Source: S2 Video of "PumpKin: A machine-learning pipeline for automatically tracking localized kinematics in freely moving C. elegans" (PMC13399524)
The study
The authors build software to measure pharyngeal pumping (feeding movements) in unrestrained, unlabelled Caenorhabditis elegans adults. It follows the grinder, a food-processing structure in the pharynx less than 30 µm wide, and filters out motion of the body and plate.

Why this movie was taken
It is an example of grinder tracking in a day 1 adult on a lawn of OP50 bacteria. Colour brightfield, no fluorescent marker. A single 250 x 250 pixel panel, cropped from a 3840 x 2160 stereomicroscope video (6.3x); a first detector finds the pharyngeal bulb and the crop is re-centred on it in each frame, so apparent background shifts can come from the crop. The orange box should be the second detector's (Faster R-CNN) grinder label, drawn by software. Strain (N2 or eat-2 mutant) and prior feeding or starvation are not stated. Recordings were generally 30 s at 22 frames/s; about half the file's frames appear to be repeats. No clock or scale bar.

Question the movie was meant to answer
Where is the grinder detected in each frame, and how well does the box follow it as the worm moves?

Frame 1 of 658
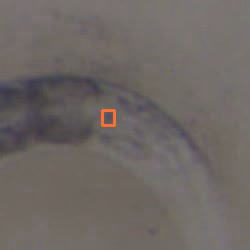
The grinder is the working tooth of the worm's pharynx, a muscular tube that draws in bacteria and passes them to the intestine. It consists of cuticle plates anchored to muscle in the terminal bulb, the rear swelling of the pharynx. Known physiology: muscle contraction opens the pharyngeal lumen and pulls in food, while in the terminal bulb it moves the plates so that they break the cells; relaxation expels liquid and returns the plates. Cholinergic MC neurons pace this through the EAT-2 receptor, and glutamatergic M3 neurons hasten relaxation. Well-fed wild-type adults on bacteria usually pump about four to five times a second, and eat-2 mutants far more slowly, so recording at 22 frames/s would catch only a few frames per fast cycle. The movie asks whether the grinder's small stroke can be followed while the whole head moves.

Here the worm's front end is bent in a smooth arc, the posture of a crawling animal, though one frame cannot show movement. The dark, granule-filled intestine begins just behind the detected grinder, and the clearer pharyngeal region curves away toward the head. The detector has enclosed a small dark spot just ahead of the intestine, where the terminal bulb should lie. Its pump phase cannot be read yet.

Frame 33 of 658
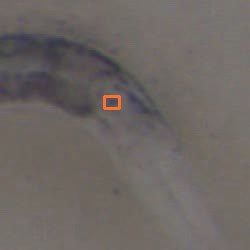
The worm shuttles along its own track instead of crawling steadily. Measured against the plate, it advances toward the head by roughly a body width by frame 12, slides back most of the way by frame 22, then advances again. The bend stays nearly fixed on the plate, so the body slips through it: with each advance it sits farther back, over the junction of pharynx and intestine, leaving the head straighter.

Body-wall muscle drives this, probably as command interneurons switch between forward (AVB) and reverse (AVA) drive. In other work, worms on food often dwell in this way, moving slowly and reversing often so that they cover little ground [PMC3610905].

The detector stays with the dark spot just ahead of the intestine throughout. Its outline flips between tall and wide from one image to the next, too erratically to read as a stroke. The gap between grinder and gut narrows briefly around frames 7–9 and again near 29, perhaps two strokes of the terminal bulb, but the turning body could also change this gap.

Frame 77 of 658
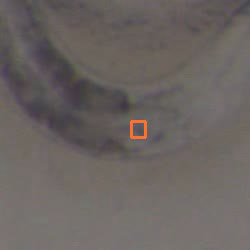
The worm now commits to forward crawling and passes half an undulation through its front end. Measured against the plate, it advances by a little over two body widths by frame 62 and about four by frame 77, quickest around frames 33–41. The old bend moves back onto the intestine while the head curves the opposite way, and by frame 77 this new bend reaches the junction of pharynx and intestine. Body-wall muscle on the former outer side must now be the shorter side there. In other work, B-type motor neurons drive such head-to-tail waves, with proprioception passing each bend backward, so forward drive has probably outlasted the earlier back-and-forth.

The intestine's paired dark flanks and pale central lumen follow the curve, and the detector stays just ahead of them. The grinder is faint at frames 55 and 77, when a dark streak lies nearby, so its identity is less certain there. It comes close to the gut at frames 69–71 and is clear of it again by 73, perhaps one stroke of the terminal bulb, although the body is turning quickly at that moment.

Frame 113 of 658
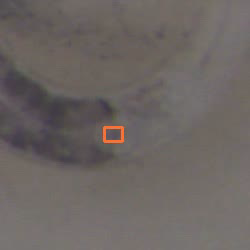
The worm's sustained forward run gives way to another short retreat and advance. Relative to the bend, the grinder slips backward by less than half a body width between about frames 83 and 95, then recovers this distance and ends slightly farther forward. By frame 113 the front of the intestine lies in the bend and the head rises more steeply beyond it. The body is again sliding through a bend that holds its shape, so body-wall muscle probably reversed its wave briefly before forward drive returned, fitting the dwelling suggested earlier.

The detector keeps to the small dark spot just ahead of the two intestinal flanks. A separate dark streak stays beside it through about frame 101, which makes a switch between the two unlikely, though it does not prove which is the grinder. At frame 113 the pharynx is blurred and the box almost touches the intestine, so its position is less secure. The box alternates between taller and wider outlines, but samples six frames apart cannot link this to pumping.

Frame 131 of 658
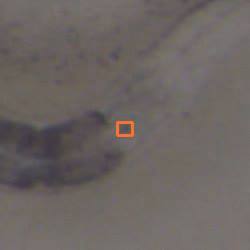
The worm keeps gliding forward through its bend, fastest at the start and slower after frame 121. Between frames 113 and 121 the steep head swings to a more oblique line and the front of the gut turns to point toward the head, while the gut behind levels out. Measured against the plate, the worm gains just under a body width, about two-thirds of it by frame 121. The curve therefore now lies farther back on the gut, so body-wall muscle is probably still passing its wave tailward. A notch marks the inner intestinal flank, perhaps where two rings of gut cells meet and are squeezed by the bend.

The gap between grinder and intestine reopens within two to four frames of 113, and the grinder is again a dark spot clear of the gut by frame 117. So brief a closure and recovery suggests one rearward stroke of the terminal bulb, although the turn of the head and a blurred detection could contribute. The box is taller at frame 125 and squarer by 131, but there is no repeating stroke to count here.

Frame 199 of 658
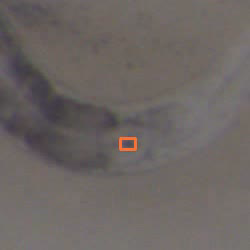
The worm returns to shuttling: it advances a little over a body width by frame 157, backs by about one width by 167, holds until about 193, then backs faster, by nearly one and a half widths, to frame 199. By frame 154 the front of the gut points obliquely along the track and the head arches the opposite way, so muscle on the inner side of that arch must be the shorter. By frame 165 the posture is back near its starting shape and hardly changes through 188. In the last retreat the concave bend shifts from the gut to the junction of pharynx and intestine, with the gut rising steeply behind, as at frame 77, because the body is backing through the same bend. Command drive has probably switched to reverse, consistent with dwelling.

The grinder drops between the front corners of the gut at frames 165–167 and again at 177, and stands well clear of them at 171–173. Displacements this brief, with the body moving little after 167, suggest strokes of the terminal bulb. The detector finds no grinder at 142 and 163, although a small spot remains in place, faint at 142 and plain at 163. At 199 a distinct dark bar lies within a pale, rounded region, probably the terminal bulb.

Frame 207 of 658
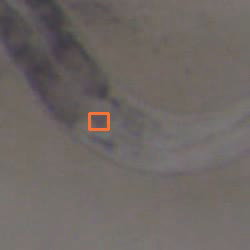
The worm keeps reversing at speed: measured against the plate, it moves tailward by about one and a half body widths, almost evenly through the interval. The concave bend stays nearly in place on the plate while the body backs through it, so it shifts from the junction of pharynx and intestine onto the pharynx, and the front of the gut straightens along the oblique track. This continues the reversal that began before frame 199. Backward drive, probably through AVA and the A-type motor neurons, is sending body-wall muscle bends headward relative to the body.

Between frames 199 and 201 the enclosed dark spot changes from wide to tall although the gut turns only modestly. A grinder stroke might do this, but so could detection noise, and one change is not a pump count. By frame 207 the box remains just ahead of the intestine, but its contents are faint and a darker streak lies on its outer side, so the grinder's identity is less certain.

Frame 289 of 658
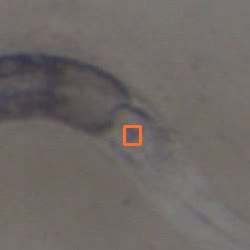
The worm finishes its retreat by about frame 211, creeps slightly forward, then backs twice along its own track. Between frames 234 and 249 it moves tailward by nearly two and a half body widths; the bend on the pharynx disappears, the pharynx straightens along the oblique line the gut had occupied, and the gut enters an arch of opposite curvature. After a small advance and a hold to about 265, it backs almost another body width by 271, then regains nearly half a width by 289. This probably reflects two bursts of AVA-driven reversal, with muscle bends passing headward, and again resembles dwelling.

From frame 249 a dark arc outlines a pale, rounded structure against the front of the intestine, probably the terminal bulb. The box lies inside it, and the dark streak remains separate, strengthening the grinder's identification over frame 207. From about 211 to 271 the grinder shifts toward the gut and away again about every ten frames. At 271–273 the arc breaks up as the grinder moves rearward, and it is whole again by 277. This is probably pumping, about two strokes a second if the file plays at the recording's 22 frames/s. At 283 the detector misses a grinder that is plainly visible.

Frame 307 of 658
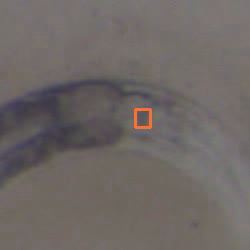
The worm stays nearly still through frame 301, then backs up with increasing speed and is still moving fast at frame 307. Measured against the plate, it retreats by about one body width, almost all of it after 301. The arch holds its place on the plate while the body slides through it, passing from the front of the gut onto the pharynx as the gut behind straightens obliquely. The brief advance before frame 289 has thus given way to another reversal, probably a new burst of AVA drive, as expected of dwelling.

The box stays within the terminal bulb. At frame 293 and again at 299–301 the grinder lies closer to the gut, the dark outer edge of the bulb is broken and a nearby streak is stronger; at 289–291, 297 and 305–307 that edge is smooth and the grinder stands farther forward. Grinder and bulb changing together while the body is almost still makes two strokes likely, probably contractions of the terminal bulb, although slight rolling or focus change is still possible. Two strokes are too few for a rate.

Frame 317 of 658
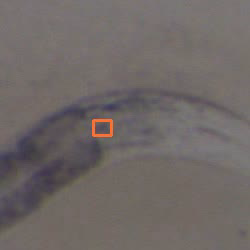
The worm keeps backing without a break, then stops abruptly. Measured against the plate, it moves tailward by about one and a quarter body widths, nearly all of it by frame 313, and then barely moves. The arch stays in place on the plate as it passes farther onto the pharynx, the front of the gut turns oblique and the head becomes less steep. AVA-driven reversal has probably ended in a pause, still compatible with dwelling.

The grinder loses most of its gap from the intestine between frames 311 and 313, and also shifts tailward relative to the streak beside it. This could be a stroke of the terminal bulb, but bending may have pressed the bulb toward the gut, or the detector may have drifted toward the pharynx–intestine junction. Between 315 and 317 the box widens while the body is almost still, making locomotion an unlikely cause. A grinder stroke is possible, but so is detection noise.

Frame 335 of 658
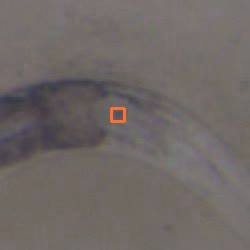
The worm ends its pause and crawls forward, regaining the distance of its last stretch of backing. Measured against the plate, it creeps from frame 319 and speeds up from about 327, for a total of about one and a third body widths. The arch stays nearly in place on the plate, so it passes from the pharynx back onto the front of the gut, which levels out as the head steepens. Command drive has probably switched from AVA to AVB, with B-type motor neurons sending bends tailward; this again fits dwelling.

The grinder nearly touches the gut at frame 323 and is clear of it by 325, while posture hardly changes. Bending therefore explains this near-contact poorly; a rearward stroke of the terminal bulb that ends between those frames is more likely, though detector drift remains possible. The box turns from square to tall by 333, then small and square, but the body is also turning, so no rate can be read from its shape.

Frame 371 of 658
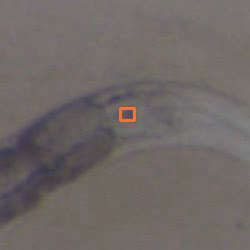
The worm finishes its forward run, slips back slightly, pauses, then reverses farther than it had just advanced. Measured against the plate, it gains about one and a third body widths by frame 345, loses nearly half a width by 349, holds through 357, then goes back about two body widths by 371, leaving it a little over one body width behind its starting point. Through these moves the arch stays roughly fixed on the plate. It lies over the front of the gut during the pause, with the head steep beyond it, and over the pharynx by 371, with the gut oblique behind. Forward AVB drive has probably given way to AVA drive, with A-type motor neurons sending bends headward, in keeping with dwelling.

The box changes from tall at 341 to wide at 347, but the body is advancing, slipping back and turning at the time, so locomotion can account for this as well as a grinder stroke can. It is still wide at 353, in the pause. At 371 the enclosed dark spot lies inside the pale terminal bulb, distinct from the outer streak and clear of the intestine, so identification is firmer, but pump rate is still unreadable here.

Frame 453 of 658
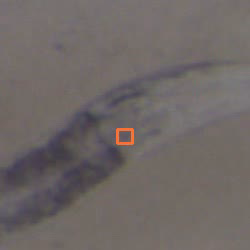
The worm continues to dwell, finishing one retreat, drifting forward, then backing in two steps. Measured against the plate, it slips tailward by about one body width by frame 378, regains nearly all of this by 413, holds to about 425, backs by a third of a width by 429, pauses through 447, then backs almost another body width by 455. The arch passes farther forward on the pharynx, leaving the front of the gut and the terminal bulb on the oblique stretch. AVA drive has probably returned, with A-type motor neurons sending bends headward.

Between frames 427 and 431 the first part of the intestine changes from a uniform block to dark flanks around a pale centre. So quick a change suggests slight body rolling or focus exposing the lumen, though gut contents shifting cannot be excluded. At 431 the grinder also drops between the flanks, perhaps in a stroke.

Tracking is weakest here. The box is clear of the gut and encloses a distinct spot at 413, but stretches at 441 and is absent at 445 and 449–451, when no compact spot can be picked out between the flanks. It returns at 453 with faint contents toward the inner flank.

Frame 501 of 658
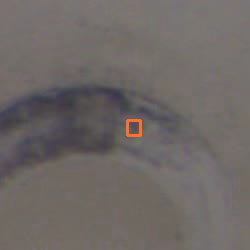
The worm ends its retreat and makes a sustained forward run. Measured against the plate, it slips very slightly farther back by frame 457, recovers by 469, gains about one body width by 477 and, after a slower stretch, roughly another between 485 and 501, about two and a half in all. The arch passes from the pharynx back onto the front of the gut, which levels out while the head steepens. Command drive has probably switched from AVA to AVB, with B-type motor neurons passing bends tailward, still compatible with dwelling.

The pale centre of the first gut segment does not simply fade. It is largely hidden at 477, shows again at 481–489 and gives way to a more even block by 493–501. Changes this quick fit rolling, bending or focus better than steady filling of the gut.

From 493 the box again encloses a distinct dark spot, apart from the outer streak, so identification is firmer than at 453. The grinder comes close to the gut near frames 461, 473 and 491 and moves clear in between. Strokes of the terminal bulb are possible, but the body is also turning and these are too irregular to give a rate.

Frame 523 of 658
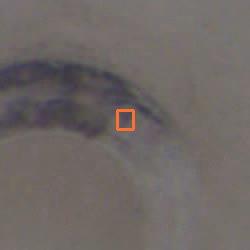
The worm pauses and then continues its forward run. Measured against the plate, it barely moves through about frame 513, then advances by a little over half a body width. The arch holds its shape as more of the front gut passes through it and the gut behind levels out, so AVB-driven forward movement has probably resumed.

At frame 505 the detector reports no grinder, yet a dark mark remains beside the gut where it should lie. This is therefore probably a missed detection, perhaps because the grinder or bulb briefly looked different.

The join between pharynx and gut alternates, and the first gut segment changes with it. At 513 and 519–521 the outer edge is stepped and the segment is fairly even; at 509, 517 and 523 the edge is smoother and a pale centre shows. Two regions changing together within a few frames argue against slow gut filling. Strokes of the terminal bulb could tug the gut this way, but slight rolling or focus could too, and no rate follows.

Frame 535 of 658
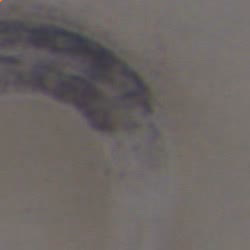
The worm keeps crawling forward and speeds up. Measured against the plate, it changes little through frame 527, then advances evenly from about 529 to 535, gaining about one body width over the interval. The arch passes farther back along the gut, whose front end now points steeply along the track toward the head. Body-wall muscle is therefore still passing its bend tailward, probably under AVB and B-type drive.

The detector finds no grinder at frames 529 and 535. At 529, however, a compact dark spot lies within the pale terminal bulb, unusually distinct, so that miss is a detection failure rather than loss of the grinder. At 535 a short dark bar level with the front of the gut is the likeliest grinder, but less certain.

The box goes from tall at 523 to wide by 531–533. A bar lying across the turning pharynx could contribute to this, as could a stroke or detection noise, so pump rate remains unreadable here.

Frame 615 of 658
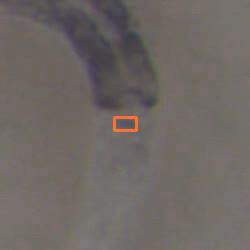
The worm keeps crawling forward but slows: measured against the plate, it gains a little over one body width, about half of it by frame 565, and has almost stopped by 600. The front gut turns from oblique to nearly in line with the pharynx by frame 588 and changes little afterwards, while the arch comes to lie farther back on the gut. The head now leans toward the arch's inner side, so body-wall muscle there is probably holding it shorter.

The detector works only intermittently at first: it finds nothing at 539, 545–547 and 553–555, and at 549 its box lies off the grinder. From 557 it mostly encloses a dark bar lying across the pharynx, just ahead of a pale dome set into the gut's front, probably the back of the terminal bulb or the pharyngeal–intestinal valve.

On this nearly still body the grinder visibly strokes. It moves back to the gut's front at 569–573, 595–597 and 607, each time returning within a few frames, and at 583–587 it lies dim against the dome and is missed. The strokes come about every 10–14 frames, near two a second if the file plays at the recording's 22 frames/s. In other work contraction of the terminal bulb turns the grinder plates [PMC7239488], so each rearward step is probably a contraction. The rate is below the 200–300 per minute usual on food [PMC11427329], but short strokes could be missed at this sampling.

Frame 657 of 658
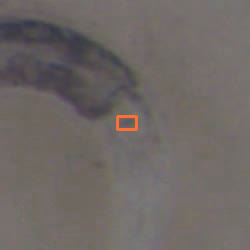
The worm ends its forward run and reverses. Its posture hardly changes through frame 635; the arch then passes from the gut toward the pharynx–intestine junction, fastest between 639 and 649, while the gut behind levels out. Measured against the plate, the grinder moves tailward by about one and a half body widths between 637 and 649, then recovers a little by 657. AVB drive has probably yielded briefly to AVA drive, consistent with dwelling.

Before the reversal the grinder keeps stroking. It sits against the gut's front at 621, is clear of it at 623–627, returns at 629–631 and is clear again by 635. The pale dome in the gut's front is flattened at 621 and fuller by 627. Grinder and dome changing on a nearly still body are best explained by strokes of the terminal bulb, about ten frames apart, in line with those just before; focus or detection drift remains possible.

At 643 the detector misses the grinder although a compact dark spot persists just ahead of the gut, so the fast retreat does not hide it. Tracking resumes at 645. Body motion is then too quick to follow the strokes.

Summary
Pharyngeal muscle draws in bacteria and moves the grinder plates in the terminal bulb to crush them before they enter the gut; MC neurons are known to pace this. Body-wall muscle meanwhile carries the feeding apparatus around.

This worm shuttled by about a body width (frames 1–33), then ran forward, reaching seven to eight body widths ahead of its start by 157. It then lost all of this and more in a series of reversals (161–167, 193–211, 234–249, 265–271, 301–315), advanced (319–345), backed again (357–378 and 447–457), made a long, slowing forward run (about 463–600) and reversed once more (637–649). It repeatedly retraced its own path, the body sliding through bends nearly fixed on the plate. Frequent reversal with little net travel resembles dwelling on food [PMC3610905], though the early run is longer than the rest. Command drive probably alternated between AVB (forward) and AVA (reverse), but no neuron was imaged.

The grinder stayed just ahead of the intestine and, on the stillest stretches, stroked visibly toward the gut and back. About every 10–12 frames is typical at 211–271 and 569–631, near two a second if the file plays at 22 frames/s. No rate for the whole recording can be read.

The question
The detector boxes a grinder in all but 18 of the 329 distinct images, through forward runs, reversals and turns. Identification is firmest where a distinct dark spot lies inside the pale terminal bulb (371, 501) or a bar crosses the pharynx (561–631). It is weaker at 77, 207, 441 and 453. Near-contacts with the gut, as at 113 and 323, are probably often real strokes. Misses fall at 142, 163, 283, 445, 449–451, 505, 529, 535–555 (intermittently), 583–587 and 643. At 163, 283, 529 and 643 the spot is plainly visible; others, such as 583–587, come when it lies against the gut. At 549 the box lies off the grinder. Without hand-marked positions, accuracy cannot be measured. The tall or wide shape of the box is a poor guide to pumping; the grinder's position relative to the gut is better.

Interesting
1. The worm backs and advances along one sinuous path, with long stretches laid over each other (1–33, 33–271, 289–371). Bend position may be held by proprioception, or the body may be confined by its track in the bacterial lawn. The movement is clear; its cause is not. Compare lawn with bare agar, and image AVA and AVB calcium in freely moving worms.

2. The grinder moves to the gut's front and back on a nearly still body (569–631), the dome in the gut's front changes too, and the bulb's edge breaks up at 271, 293 and 299. Terminal-bulb contraction probably pulls the grinder back and tugs the valve. Confidence that these are strokes is moderate to high. Confidence in the rate is lower: it is below the 200–300 per minute usual on food [PMC11427329] and above the 32–66 reported for two eat-2 mutants on serotonin [PMC6499512], but strain and true frame timing are unknown, and short strokes could be missed. Faster, magnified imaging would test this.

3. The first gut segment gains a pale centre within a few frames (427–431) and later loses and regains it repeatedly, in step with the shape of the pharynx–gut join (509–523). That is too quick for slow filling; rolling, focus or tugging by the bulb could explain it. Feed fluorescent bacteria or beads while tracking body roll.

